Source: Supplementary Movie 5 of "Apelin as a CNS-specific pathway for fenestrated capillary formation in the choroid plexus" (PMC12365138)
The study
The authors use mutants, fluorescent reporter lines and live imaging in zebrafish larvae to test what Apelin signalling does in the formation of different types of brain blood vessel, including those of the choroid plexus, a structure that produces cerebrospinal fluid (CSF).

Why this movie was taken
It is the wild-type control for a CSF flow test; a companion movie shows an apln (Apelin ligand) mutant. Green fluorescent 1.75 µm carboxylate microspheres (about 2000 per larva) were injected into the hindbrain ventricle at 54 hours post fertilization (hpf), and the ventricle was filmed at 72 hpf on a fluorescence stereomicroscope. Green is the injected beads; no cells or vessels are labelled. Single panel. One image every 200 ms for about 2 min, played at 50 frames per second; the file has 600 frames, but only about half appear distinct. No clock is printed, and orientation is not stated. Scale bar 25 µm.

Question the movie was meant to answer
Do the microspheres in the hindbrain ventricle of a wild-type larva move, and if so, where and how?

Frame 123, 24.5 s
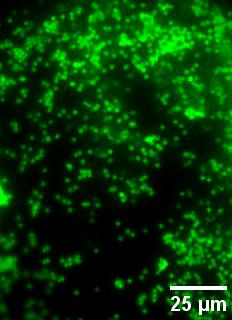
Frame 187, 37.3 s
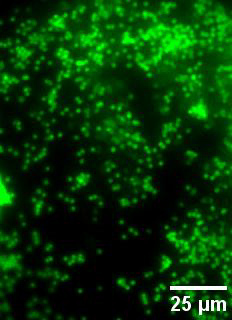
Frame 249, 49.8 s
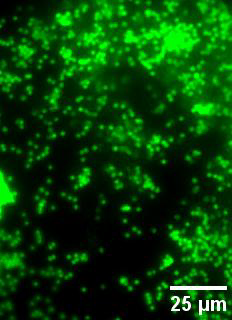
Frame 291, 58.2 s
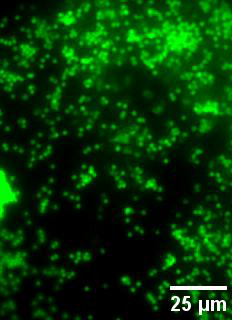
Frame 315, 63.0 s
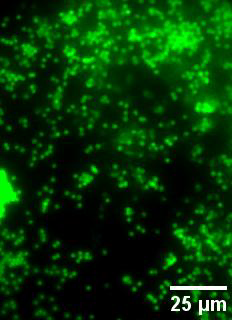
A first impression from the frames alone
The small eddy seems to travel with the tissue, so its driver is probably anchored to the lining. In the frames, attached beads drift about 15 µm over the movie. By rate, that is roughly 8-9 µm between the first clear loop (about 24 s) and the last circuits (94-98 s), more than the eddy's own width of about 5 µm. The notes still place the loops beside the same fixed beads and dim clump, with about 85% of fast steps turning one way. If tracking confirms this, the flow source is carried by the larva. That disfavours heating by the excitation light or another cause fixed to the microscope, and it disfavours a passing surge. One motile cilium or a small patch on the lining or plexus would fit (inference). Cilia are not imaged.

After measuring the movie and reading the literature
Tiny brain-fluid eddy stays fixed to moving tissue
In one zebrafish larva's brain ventricle, beads were caught circling the same spot, about 5 µm across, seven times in 73 seconds, and that spot moved with the tissue as the fish slid across the picture, so the eddy belongs to the animal and not the microscope.

What drives this eddy was not tested: no cilia are imaged, and neither movie arrests cilia or heart. What could be tested is whether it moves with the larva, and it does.

Beads injected into the hindbrain ventricle mostly stick, and the stuck beads slide about 13 µm across the picture in two minutes. A few free beads still travel, along one corridor, into a gap bounded by fixed beads, and go round it. Because drift exceeds eddy size, the frames can be told apart. A whole-field search gave 49 candidate loops; seven lie at this site, between frames 120 and 488, all seven clockwise, radius 2.2 µm. They may come from fewer than seven beads. Corrected with 25 nearby attached beads, the centres scatter by about 1 px, while in the image they march 20 px. Eddy displacement against tissue drift has slope 1.07 (95% CI 0.93-1.21), where 1 is tissue-fixed and 0 image-fixed. The same fixed beads surround the orbit at about 24, 71 and 95 s.

Some measurements went the other way. Global registration alone gave a y slope of 1.42, excluding 1, until a local residual was removed. A motion-energy map fitted neither frame. Slower steps are only 69% clockwise. No loop was found at the site before frame 120 or after 488; focus and bead supply change, so this cannot be read either way.

The interpretation goes further than co-movement allows. A cause fixed to the microscope is ruled out, but flow from distant cilia, ventricle shape or heartbeat would also be carried by the larva. A local driver is favoured by speed: in the three of seven passes that could be measured, beads orbit about three to four times faster than they approach, although pooled speeds overlap and depth is unseen. Constant sense argues against a purely pulsatile drive. A motile cilium or small ciliated patch fits the scale, as inference.

The apln mutant movie has similar orbits at about three sites, so they are not peculiar to this fish; one larva each allows no comparison of genotype.

The paper says only that beads moved in both genotypes and that ependymal motile cilia circulate this CSF; I found no loops or speeds there. Cilia-driven vortices in zebrafish ventricles are published at larger scale, with bead-coated rotating cilia in Xenopus and single-cilium vortex models. What remains new is small: one micro-eddy measured as tissue-fixed. The key zebrafish paper could not be opened. Deciding experiment: labelled cilia filmed fast at such a site, with immotile-cilia mutants and brief heart arrest.

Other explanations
1. Image-fixed cause (heating by the lamp, stage or optical artefact): predicts slope 0; observed 1.07, CI 0.93-1.21, n=7. About 0.01; weak beforehand too, since wide-field light gives no 2 µm source.
2. Passive eddy in a stream driven by remote cilia or bulk CSF flow: also moves with the larva, so the drift test cannot exclude it. For: a directed stream feeds the loop. Against: orbit faster than approach in 3 of 3 passes. About 0.28.
3. Heartbeat or movement surge: walls co-move as well, so the first reader's claim that co-movement disfavours a surge does not follow from co-movement. Against: same sense in 7 of 7 loops over 73 s. 5 frames/s cannot properly resolve the heartbeat. About 0.04 as sole driver; it may modulate.
4. Tethered or tumbling clusters: true at another site (tissue 89,172; mixed sense). Unlikely here because beads enter, circle and settle or leave. About 0.02.
5. Tracking or registration error: residual of about 2 px found and corrected, far below the 20 px image shift; loops visible by eye. About 0.01.

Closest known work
Nearest opened: PMC12344991 (passages): zebrafish embryo ventricles; particle tracking and Stokes models, cilia-driven vortices that vanish without cilia in the model, pulsatile flow from the heart. Same: steady vortices in zebrafish ventricles. Differs: large-scale vortices, not a 5 µm loop. What is left as new: the small size and the measured attachment of one eddy to the tissue.
PMC9495466 (passages): simulated single cilium gives a rotating vortex at 30° tilt. Differs: 2-D simulation.
PMC3350447 (passages): Xenopus larvae; closed circular bead movements, and bead-coated cilia rotating on the third-ventricle wall. Differs: species, site, beads stuck to cilia.
PMC4915066 (passages): zebrafish CSF movement partly depends on heartbeat; brain cilia immotile at 27-30 hpf. Relevant to the surge rival, at younger ages.
PMC6345627 (Olstad 2019, known from a check's reference list): could not be opened. PMC8524669 (D'Gama 2021): same list, not opened. Either may already show such small eddies.

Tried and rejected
Tracker-free motion-energy map, early against late: best offsets -7,4 px (early to late) and -17,8 px (early to middle), fitting neither frame, because the feeding corridor lies along the drift and resembles itself when shifted. Not used; it does not support the claim.
Circle fits in a tissue-fixed window could bias centres, so the search was repeated over the whole field.
Global registration left about 2 px residual and a y slope above 1; corrected with local beads.
The strongest motion in the field, near tissue (89,172), is a tumbling cluster with mixed sense, not this eddy.
Duplicate frames: not found.

